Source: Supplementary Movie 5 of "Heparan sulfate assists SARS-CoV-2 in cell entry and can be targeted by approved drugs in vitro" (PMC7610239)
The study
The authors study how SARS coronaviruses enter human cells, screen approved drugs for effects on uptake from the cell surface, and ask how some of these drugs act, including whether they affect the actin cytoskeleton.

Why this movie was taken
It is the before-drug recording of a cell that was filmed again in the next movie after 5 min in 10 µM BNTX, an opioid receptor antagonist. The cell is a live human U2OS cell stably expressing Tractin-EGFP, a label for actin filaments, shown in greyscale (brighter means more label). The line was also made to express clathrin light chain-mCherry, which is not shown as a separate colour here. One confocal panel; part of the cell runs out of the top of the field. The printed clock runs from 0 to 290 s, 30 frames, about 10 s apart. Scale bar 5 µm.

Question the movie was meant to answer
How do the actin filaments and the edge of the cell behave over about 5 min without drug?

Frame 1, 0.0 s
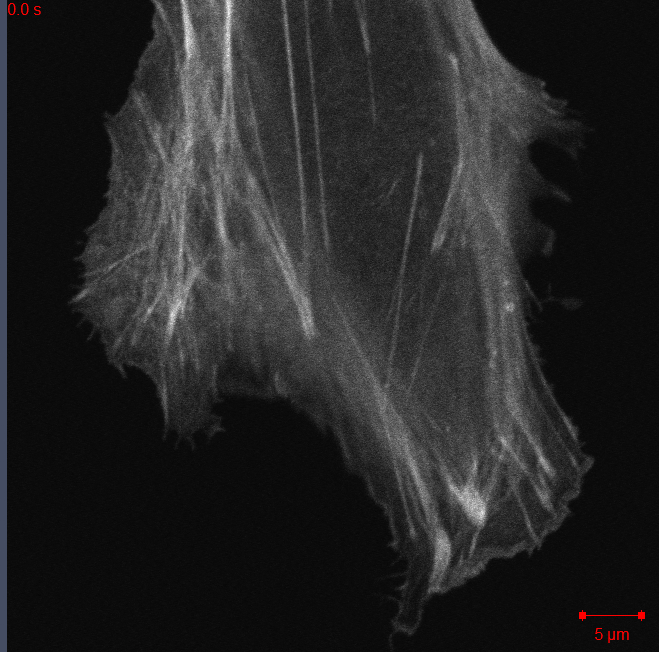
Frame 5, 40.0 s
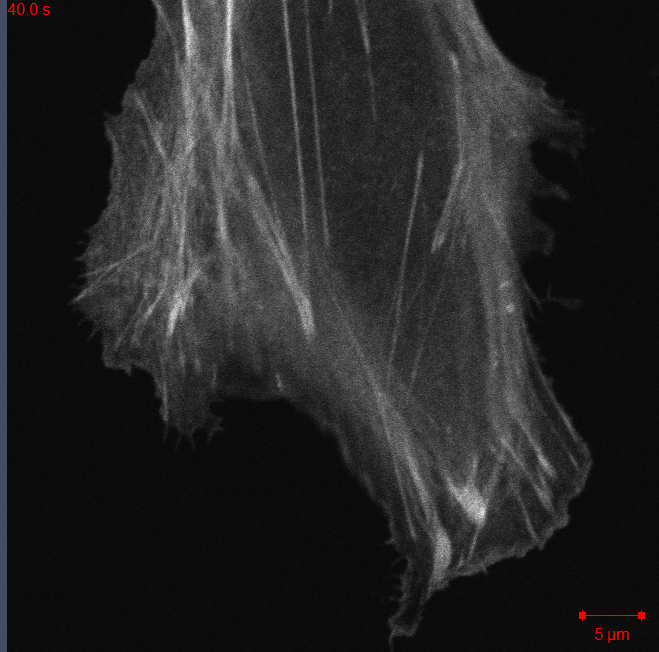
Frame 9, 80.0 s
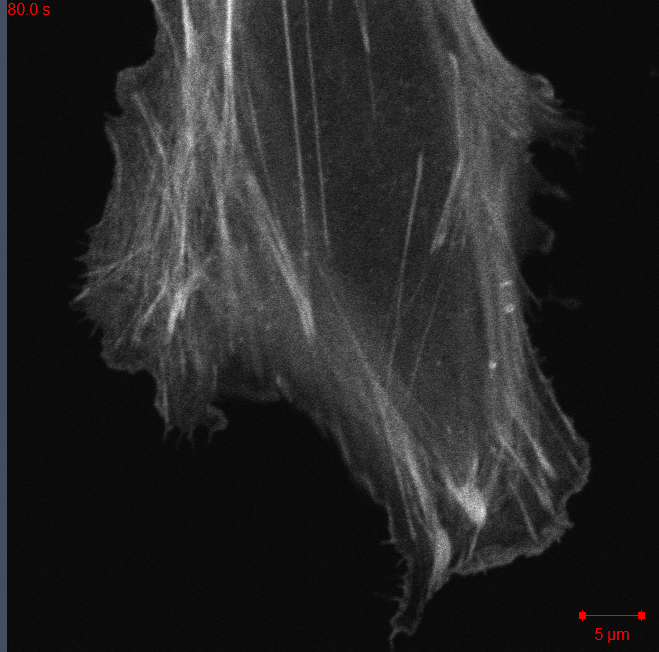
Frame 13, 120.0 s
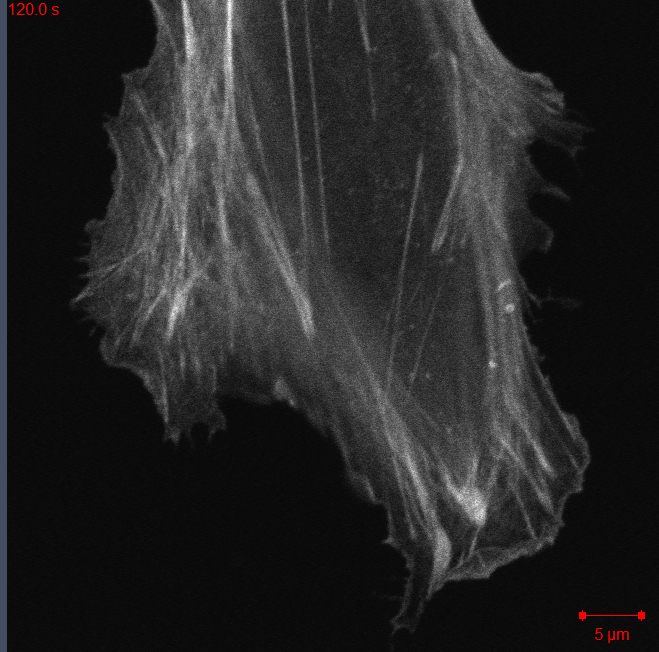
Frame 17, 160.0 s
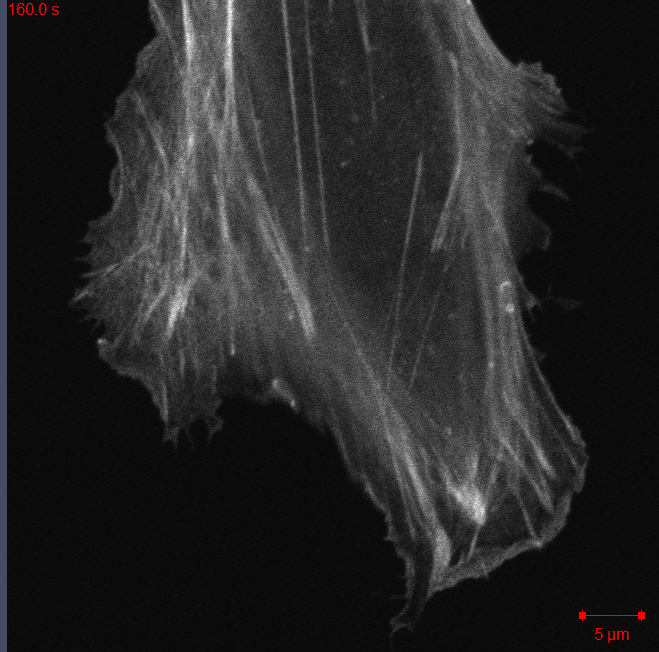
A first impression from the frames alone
The untreated baseline seems to drift from a spiky, ragged edge toward wider sheets, not fluctuate around a fixed state. Seen: besides local cycling, the opposite flap grows from ragged points into a broad lobe that stays extended, the two-spiked lobe's upper flank bulges and stays out, spikes on the lower lobe's inner side are largely replaced by a smoother sheet, and the lower rim is much wider after 220 s than at the start. Earlier notes treat these mostly as separate exchanges. Inference: the cell may be slowly shifting toward sheet-like protrusion, through a spontaneous change in Rac/Arp2/3 activity or a response to illumination, temperature or handling. This matters because a later drug recording of the same cell would inherit the trend.

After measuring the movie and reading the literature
Untreated cell's edge grows sheets, only locally
In one untreated cell filmed for five minutes, four of six measured edge regions grew wider, smoother sheets while two shrank, and the growth came mostly as a late push that had stalled by the end, so ordinary local sheet growth and retraction is likelier than a whole-cell drift, although the movie is too short to prove it.

What cannot be tested comes first. Telling a lasting drift from a slow cycle needs a longer no-drug recording; blaming light or handling needs a dose series. The paper has neither. Everything below rests on one cell filmed for 290 s.

The first reader saw correctly that several parts of the edge become smoother and broader. The bright actin rim of the lower lobe widens from about 0.45 to 1.1 µm, and four of six measured regions gain area while losing fine spikes. The flap and the upper flank of the two-spiked lobe move out more than 1 µm. The stage moves less than half a pixel, intensity is steady and fixed stress fibres keep their contrast, so these movements are real.

The larger claim, one direction for the whole margin, does not hold. Two of six regions withdraw. Of 67 short stretches of edge, 28 moved out, 14 moved in and 25 hardly moved; the imbalance is unconvincing (p = 0.07). Area does rise at all three thresholds, but only by about 2%, and total spikes fall clearly at only one threshold. Nor is it a slow ramp: mean edge speed is near zero until about 190 s, peaks around 210-220 s and is back to zero at the end, when the lower lobe is pulling in. One rim site advanced, retreated and advanced again. Against my reading, the flap and upper flank had not returned by the end. I also asked whether the late push is a cell-wide pulse; it depended on the threshold and on two strong stretches.

The likeliest reading is ordinary: lobes extend and collapse on their own schedules, and the movie is shorter than one slow cycle. Published cycles last about ten minutes (PMC3914813), and sheets overrunning filopodia are described (PMC4167701). Rac or Arp2/3 is inference. Light effects in the papers opened differ in kind or timing. The one other untreated cell gains a little area, but its rim dims and no sheets form.

What remains is a caution. Under BNTX the same cell loses area (-11% in 590 s), opposite to the baseline, so an inherited trend toward sheets would not produce that. Yet Fig 4g's time zero resembles frames 20-22, a smooth phase, more than frame 1, and Supplementary Fig S3 offers only stills. With one cell and no vehicle recording, the size of the drug effect, and its separation from handling, stay uncertain.

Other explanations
1) Spontaneous slow shift of this cell to sheet-like protrusion: for, rim width rho 0.94, 4 of 6 regions gain, area rises at all thresholds; against, 2 of 6 regions withdraw, 2% area, push then stall, no sheets in the other untreated cell. About 0.12.
2) Response to illumination or handling: for, blue light raises PC3 motility at some intensities (PMC8718804), and handling before time zero is unknown; against, 2 min at moderate intensity had no later motility effect there, fibroblast morphology changed only after 15-30 min (PMC4686977), and movie 1 forms no sheets (1 cell). Untested: no dose series. About 0.08.
3) One cell-wide pulse at about 200-230 s: for, p=0.010 at threshold 20; against, p=0.035 at threshold 16, 0.53 at 26, and 0.28 without the two strongest bins. About 0.07.
4) Focus or intensity artefact: against, edges move 1-2 µm while fixed fibres stay sharp. About 0.02 for the sheets; possible for the dim right flank.

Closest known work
Nearest: PMC3914813 (opened), Formation of Transient Lamellipodia. Same: sheets that form, last 30 s to many minutes and collapse at many sites, cycles about 10 min. Differs: model fitted to other cell types. PMC4167701 (opened): lamellipodia advance along and overrun filopodia in fibroblasts, as spikes are absorbed here; differs: spreading cells, integrin label. PMC8718804 and PMC4686977 (opened): light effects on motility and contractility; neither, in the passages read, shows spikes turning to sheets in 5 min. PMC10724141 and PMC7380942 (abstracts): Rho/Rac in protrusion-retraction. What is left as new: nothing in kind; only the measurement that this one before-drug recording is not stationary.

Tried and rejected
Whole-cell spike count: depends on threshold. Cell-wide pulse: fails at threshold 26, in the sign version and without two bins. Interior dots as a sign of activation: weak, crude detector, 9-18 early vs 13-21 late. Trend carried into movie 6: its first frame already shows ragged spikes and no bright rim, the reverse of the trend, though display scale differs. Pairwise regional rates: lobe, flap and upper flank go together (r 0.50-0.66) but the two-spiked lobe goes against them (r -0.42 to -0.77).

